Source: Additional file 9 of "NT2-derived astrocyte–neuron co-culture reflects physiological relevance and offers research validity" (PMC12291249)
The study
The authors treat the human pluripotent cell line NT2 (NTERA-2 cl.D1) with retinoic acid to make neurons and astrocytes, and characterise the cultures by proteomics, immunostaining, time-lapse imaging and electrophysiology.

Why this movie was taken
It is a functional test of the "mature astrocyte" (mA) culture, matured for 6 weeks on poly-d-lysine-coated coverslips; mA cultures may contain up to about 5% neurons. Cells were loaded for 30 min with Fluo-4-AM, a calcium-sensitive dye (greyscale, brighter when calcium rises). ATP (10 µM final) was added to the bath just before measurement. Single panel, 20x objective, 400 ms exposure; printed clock 0 to 79.6 s over 200 frames, 0.4 s apart. The stated field is about 710 by 532 µm; the scale bar is unlabelled, about 100 µm if the full field is shown.

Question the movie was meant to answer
Does calcium signal change in these cells after ATP, and if so in which cells, when and how?

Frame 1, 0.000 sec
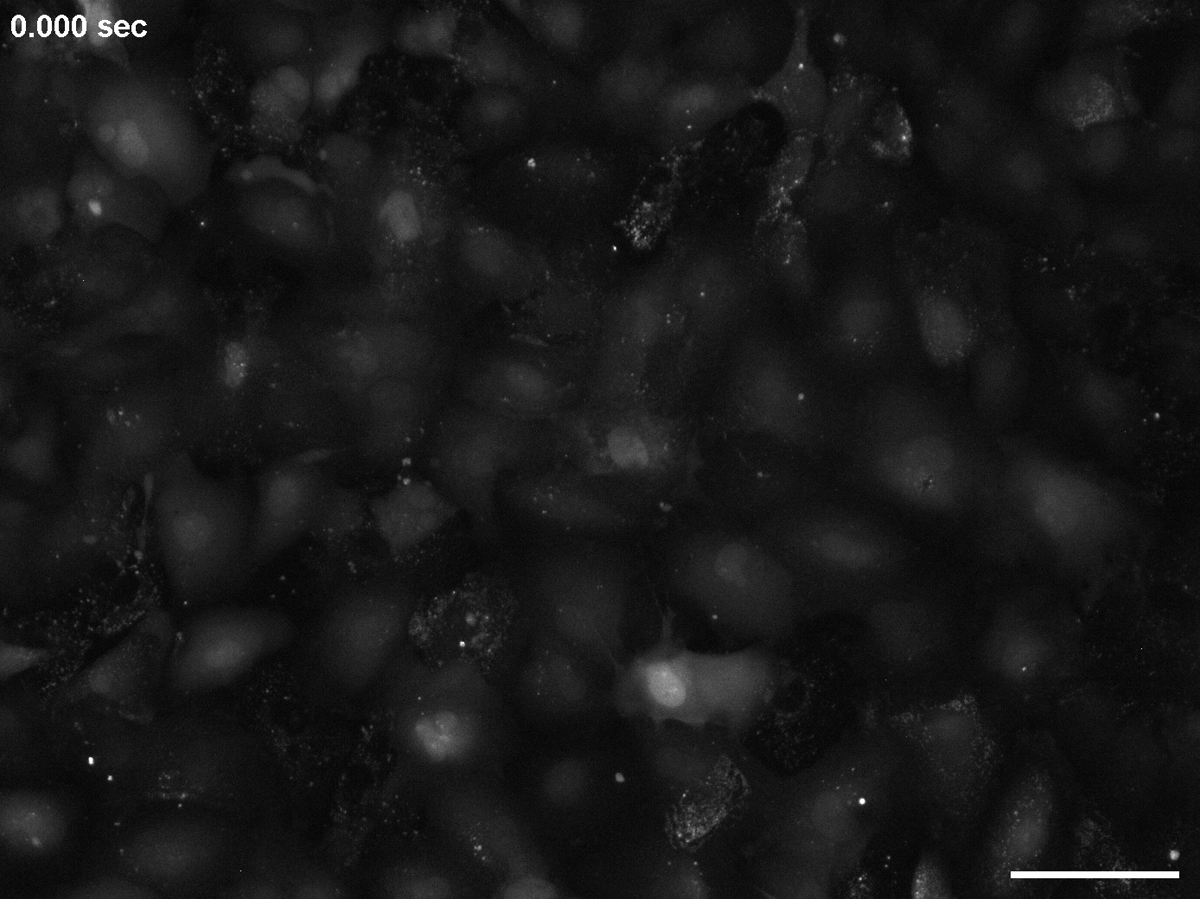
This is a near-confluent sheet of human NT2-derived astrocytes: broad, flat, polygonal cells packed edge to edge, possibly with a few neurons that shape alone cannot identify here. Astrocytes do not rely on action potentials; they signal largely through cytosolic calcium. At rest, SERCA pumps load calcium into the ER and plasma-membrane pumps expel it, keeping cytosolic levels near 100 nM in most cells. In other astrocytes, ATP acts mainly through Gq-coupled P2Y receptors: phospholipase C makes IP3, and IP3 receptors release ER calcium. P2X channels can add entry from outside, and gap junctions or released ATP can recruit neighbours. The experiment asks whether these cells have built that machinery.

Most cells now look close to rest, with dim, even Fluo-4 signal, somewhat stronger over the nucleus, where the cell is thickest and dye also accumulates. A few cells are brighter, notably one with an intense nucleus and lit cytoplasm; that could be raised calcium, but also heavier dye loading, since Fluo-4 is not ratiometric. Speckled cells with dark cytoplasm probably hold dye in organelles, or are damaged and have leaked it. Because ATP was added just before recording, this is not a true pre-stimulus baseline; each cell's later change will be more informative than its brightness now.

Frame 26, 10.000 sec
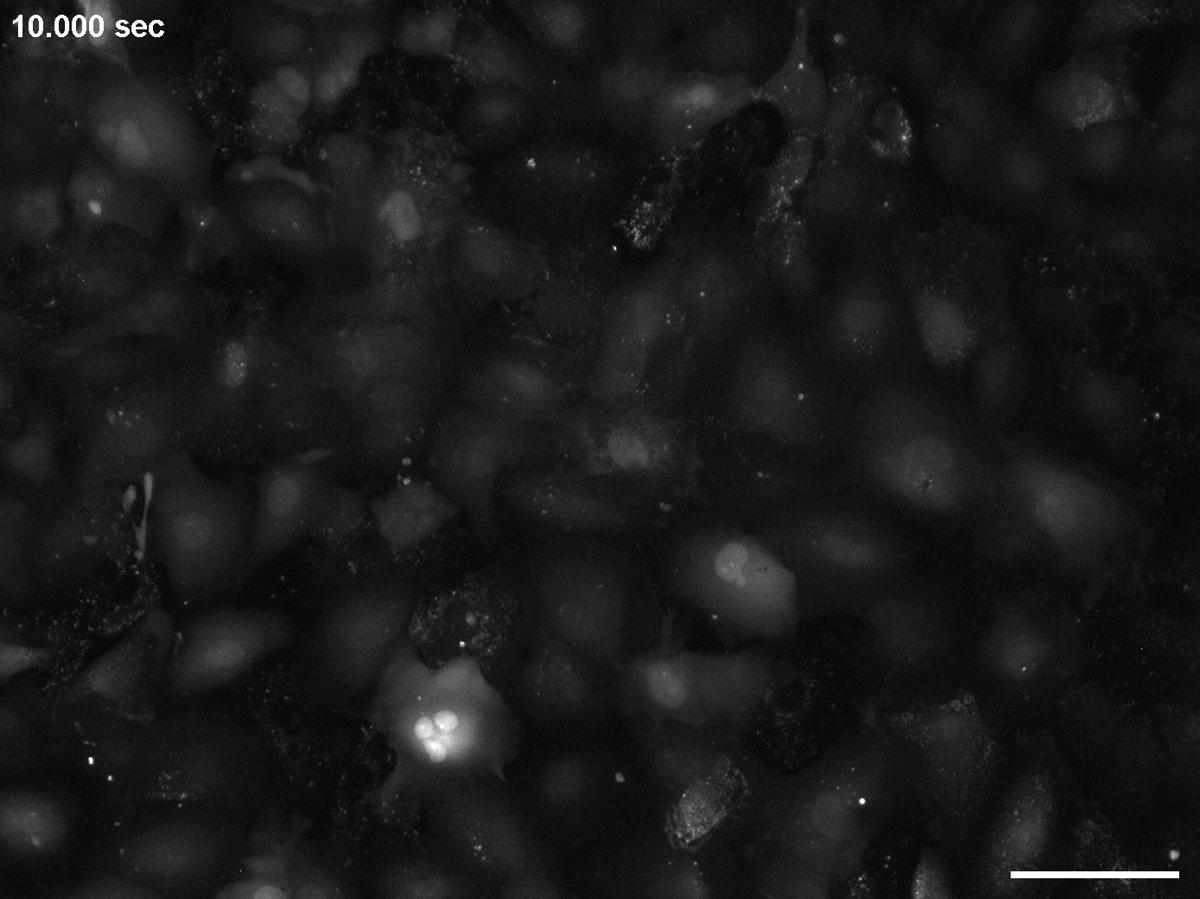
Individual astrocyte-like cells are firing separate calcium transients, each on its own schedule. The cell that began brightest dims steadily from the first frame, through nucleus and cytoplasm together, and has lost half of its excess by about 7 s while most others stay steady. That points to the tail of a transient that began before recording and is being cleared, probably by SERCA and plasma-membrane pumps, and argues against heavy dye loading as the main reason for its initial brightness.

Meanwhile a cell with several nuclei, or one lobed nucleus, climbs steeply between about 3 and 5 s; its upper cytoplasm follows only by 7 to 8 s, so release starts near the nuclei and spreads outward. That is as expected if ER release feeds on itself and calcium enters the nuclei through their pores. A small compact cell at upper left gives a weaker transient near 2 s, another at the top follows near 4 s, and a third bright cell rises after about 8 s. At the left, a thin branched process lights at its swollen base near 3 s and at its tips only by about 8 s; it could belong to a neuron or an astrocyte.

Most cells between the responders remain dim, so no intercellular wave is visible. Differing P2Y receptor levels or store filling could explain the staggered timing, but without a pre-ATP baseline, spontaneous activity remains possible.

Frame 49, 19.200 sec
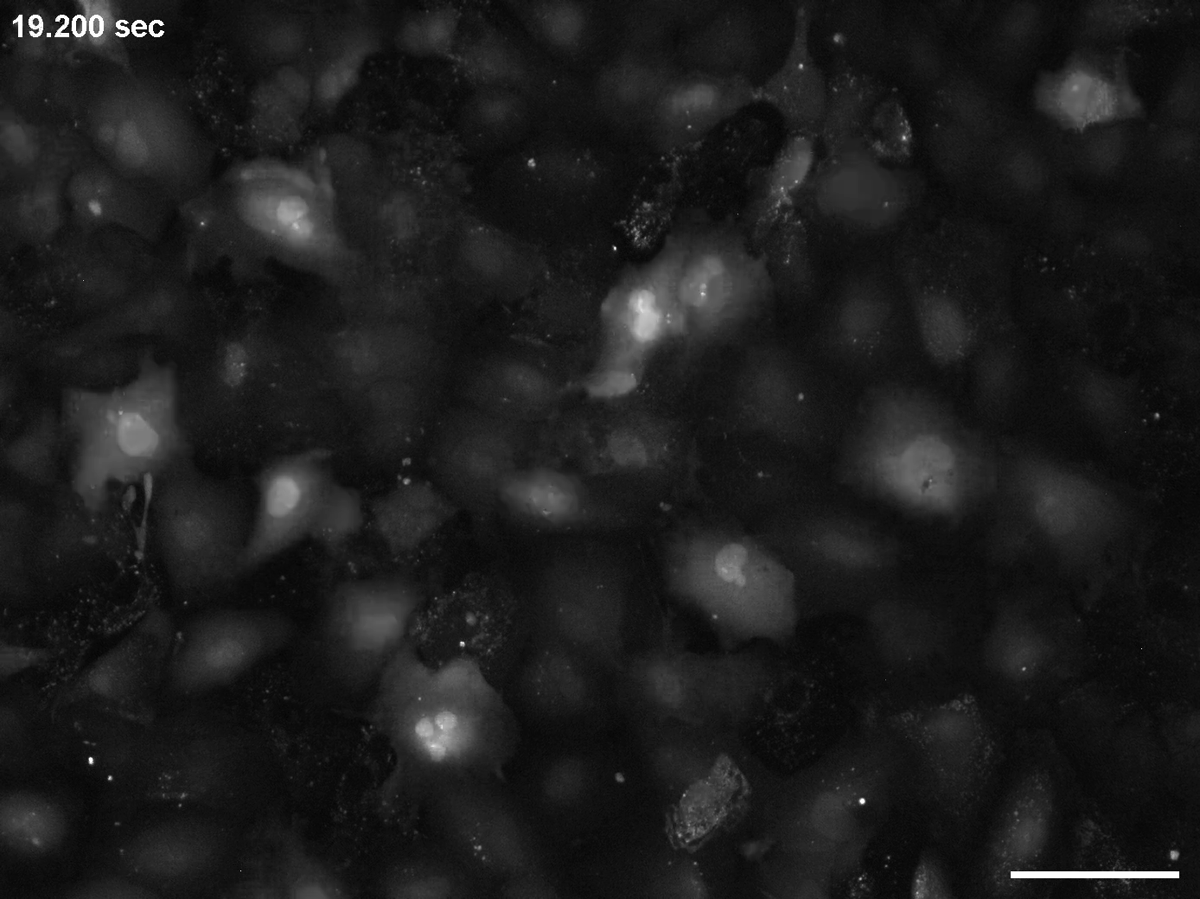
The culture is now recruiting many more cells, each switching on steeply after its own delay. A cell at upper left and an elongated central cell begin near 11 to 12 s and are bright by 14 s. In the central cell the narrow lower process lights first and the nucleus about 1.5 s later, so release starts at one end and travels through the cell. About ten others, widely scattered, follow between 14 and 19 s. This accumulation favours ATP-driven signalling over sparse spontaneous activity, though without a baseline it does not prove it. A delay followed by a fast rise fits IP3 building to a threshold, after which ER release feeds itself; uneven ATP mixing could also stagger the onsets.

Responders still appear far apart with quiet cells between them, so no culture-wide wave is evident. One pair is suggestive: the central cell's immediate neighbour rises about 4 to 5 s after it, which could reflect gap-junction or released-ATP coupling, or simply a longer latency.

The multinucleate cell passed its peak near 8 s and has lost roughly half of its rise, but it is still well above its start, so release or entry is probably still partly offsetting the pumps. Others, active earlier, have dimmed.

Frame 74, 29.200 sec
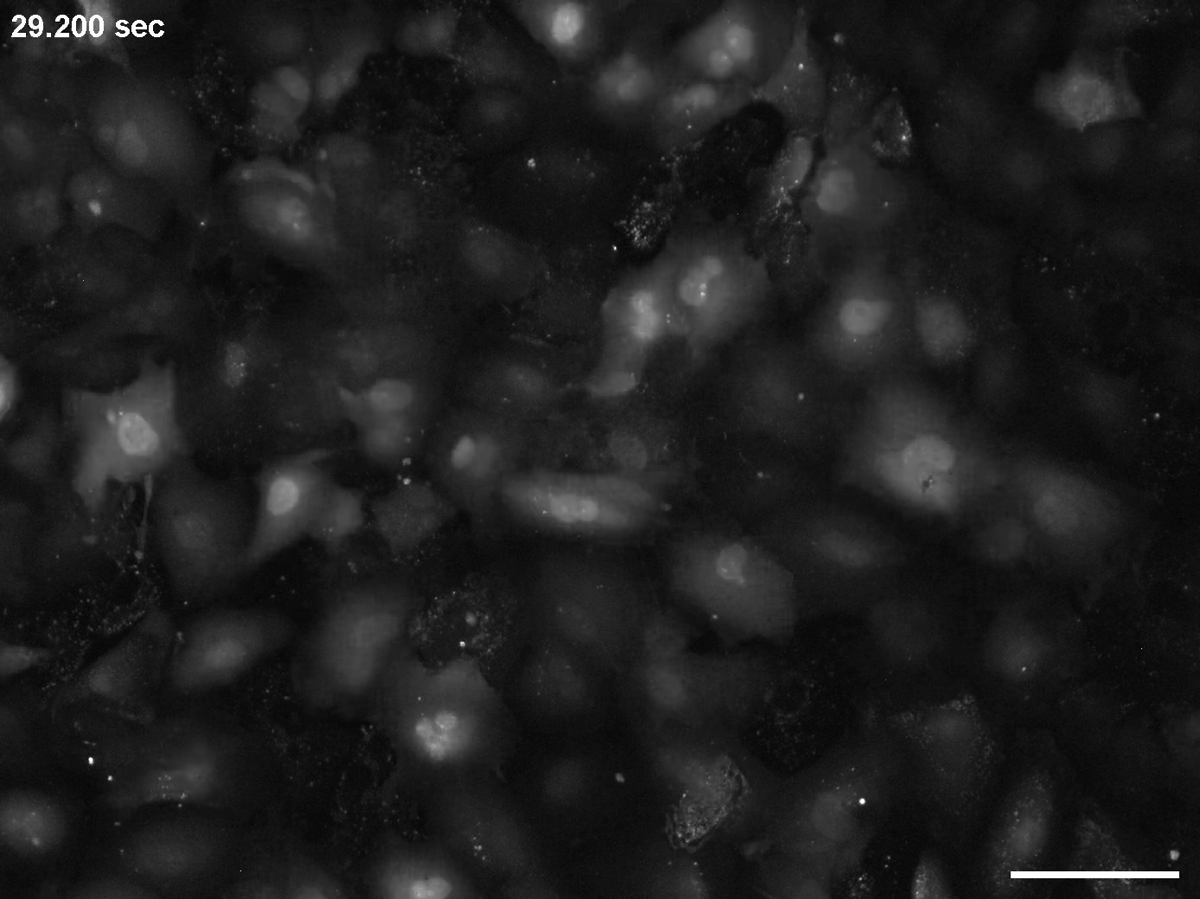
Calcium release in the astrocyte-like cells is clearly spatially organised: it starts at one place and travels through the cell. The elongated cell below centre, lit mainly around one end at 19.2 s, fills along its length by about 24 s, a front of roughly 12 µm/s. Another cell lights first in a pointed process near 26 s, and its nucleus follows by 29 s. This fits calcium sensitising neighbouring IP3 receptors, so release passes along the ER, rather than uniform entry across the membrane.

Recruitment continues at scattered sites. A cell beside the elongated one lights around its nucleus near 22 s, and two cells at the top join by 29 s, several seconds after a nearby cell. Local coupling is possible, but most neighbours stay quiet. Not every new rise is a new cell: the compact cell at upper left, which fired near 2 s and had returned to rest, fires again near 22 s. Its stores must have refilled or kept enough calcium for a second release, as in an IP3-driven oscillation.

Early responders, notably at upper left and in the central pair, fade over many seconds, far more slowly than they rose. Pumps are probably gaining on declining release, with residual IP3 or calcium entry prolonging the tail.

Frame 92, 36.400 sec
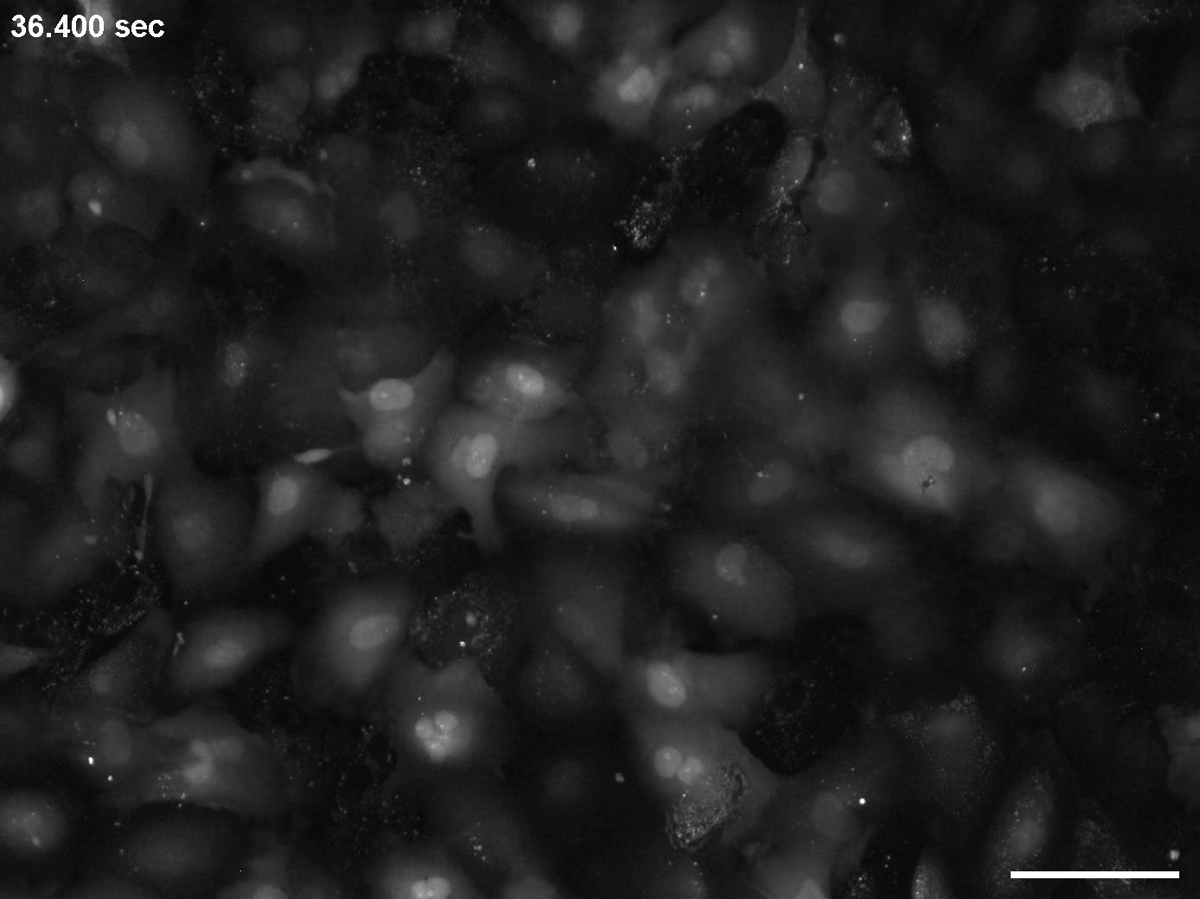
Neighbouring astrocyte-like cells are now releasing calcium in clusters, which is compatible with local coupling but does not establish it. Left of the elongated cell, two adjacent cells rise with overlapping timing from about 29 s; one, already lit around its nucleus, fills into its tapered process by about 33 s. A cell touching it stays dim until near 35 s, then its cytoplasm brightens, followed by its nucleus at 36.4 s. IP3 passing through gap junctions or locally released ATP could explain this, but so could similar latencies, and many bordering cells stay quiet.

Lower down, another adjoining pair rises between about 31 and 35 s. One of the two is the cell that was brightest at the start and had returned to rest by about 18 s, so this is its second transient. The cell left of the speckled one also fires again near 32 s, about 13 s after its first rise. Cells can therefore re-release calcium within tens of seconds, and clustered timing may partly reflect cells repeating on their own cycles.

A slim, spindle-like structure lights up from about 33 s; it may be a fine process or a neuron.

The earlier central pair and the star-shaped cell near the left edge fade, and the first multinucleate cell, after losing about three quarters of its rise, stops falling near 32 s. Clearance or continuing release therefore differs between cells. A speckled, dark cell still barely responds, consistent with dye compartmentalisation or damage.

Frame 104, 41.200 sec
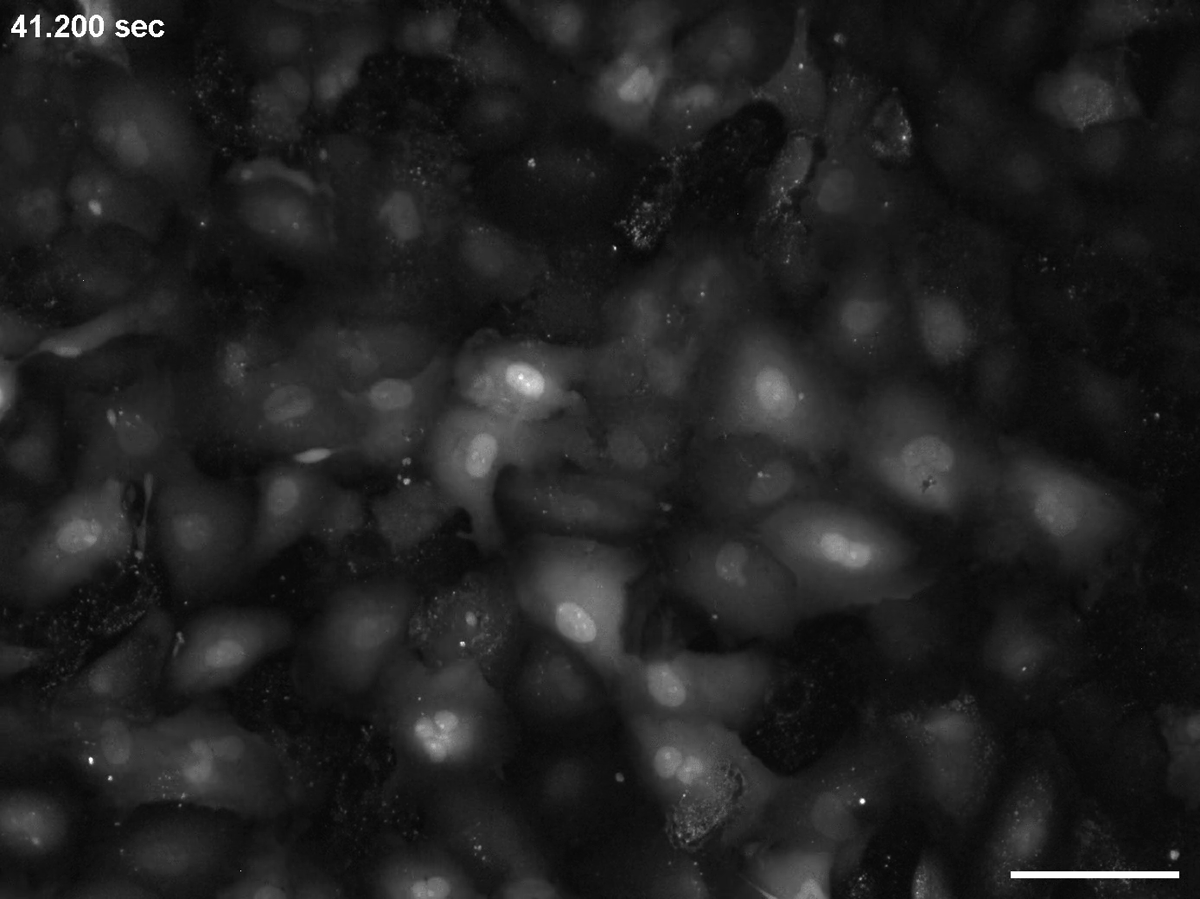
The astrocyte-like cells are still being recruited more than 35 s into the recording while earlier responders recover, so activity keeps shifting between cells rather than peaking together. Between about 37 and 40 s, a dim cell below the elongated one lights up first at the end touching its bright lower neighbour, then around its nucleus, then at its far side. That direction fits IP3 or released ATP arriving from the neighbour, though the cell's own release site may simply lie there.

The speckled, dark cell beside it now responds. From about 38 s its nucleus and the cytoplasm facing that newly active cell brighten, ahead of its far side. It is therefore alive and able to raise calcium, so its dark, speckled look reflects trapped or sparse dye more than loss of function. The order again suits a local signal, without proving one.

To the right, another cell's cytoplasm brightens by 38 s and its nucleus stands out by 38.8 s, consistent with cytosolic calcium entering the nucleus. A spindle-shaped cell nearby climbs more gradually, over about 4 to 5 s, yet a cell bordering it barely changes, so adjacency alone is not enough.

Clearance is slower than release throughout: the cell left of the central cluster and the elongated cell both dim over many seconds. The first multinucleate cell is no longer falling and creeps upward, so its release or entry probably again outweighs the pumps.

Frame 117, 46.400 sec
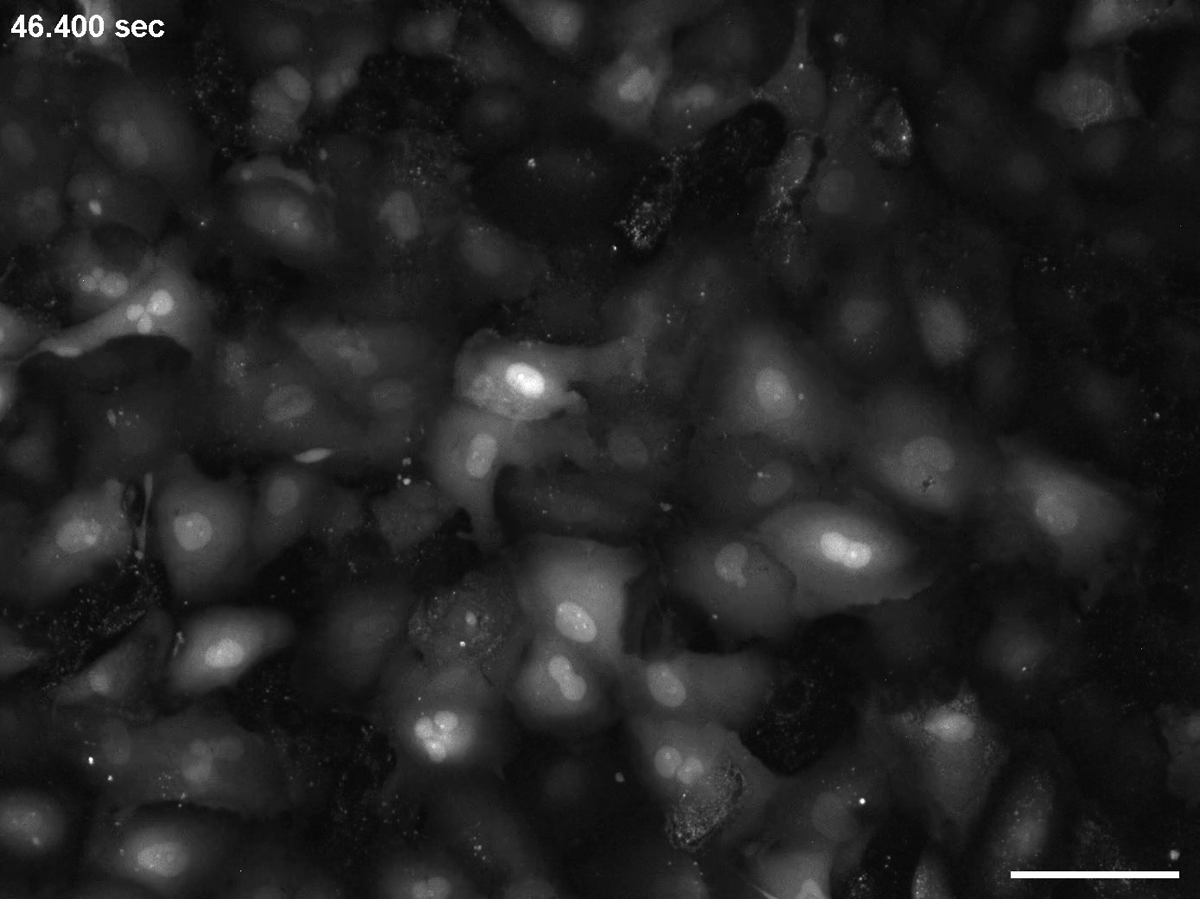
Calcium now passes from a process into its cell body, the clearest case so far of release travelling within one astrocyte-like cell. At the left, the process is already lit at 41.2 s; the multinucleate body it joins brightens from about 42.8 s and its nuclei stand out by 44 s. A neighbour with clustered nuclei follows by about 46 s. That order fits regenerative release along the ER, then IP3 or ATP reaching the next cell, though similar latencies remain possible.

Below the elongated cell, a dim cell bordered by active ones brightens in its cytoplasm near 44 s and in its nuclei by 45.6 s, again suggesting local coupling. Yet one at the lower left rises around 46 s without an obvious newly active neighbour, so cells probably also reach threshold independently.

The bright central cell strengthens and fills a side extension, probably through renewed or continuing release. Several quieter cells to its left and right dim, showing that clearance continues alongside recruitment.

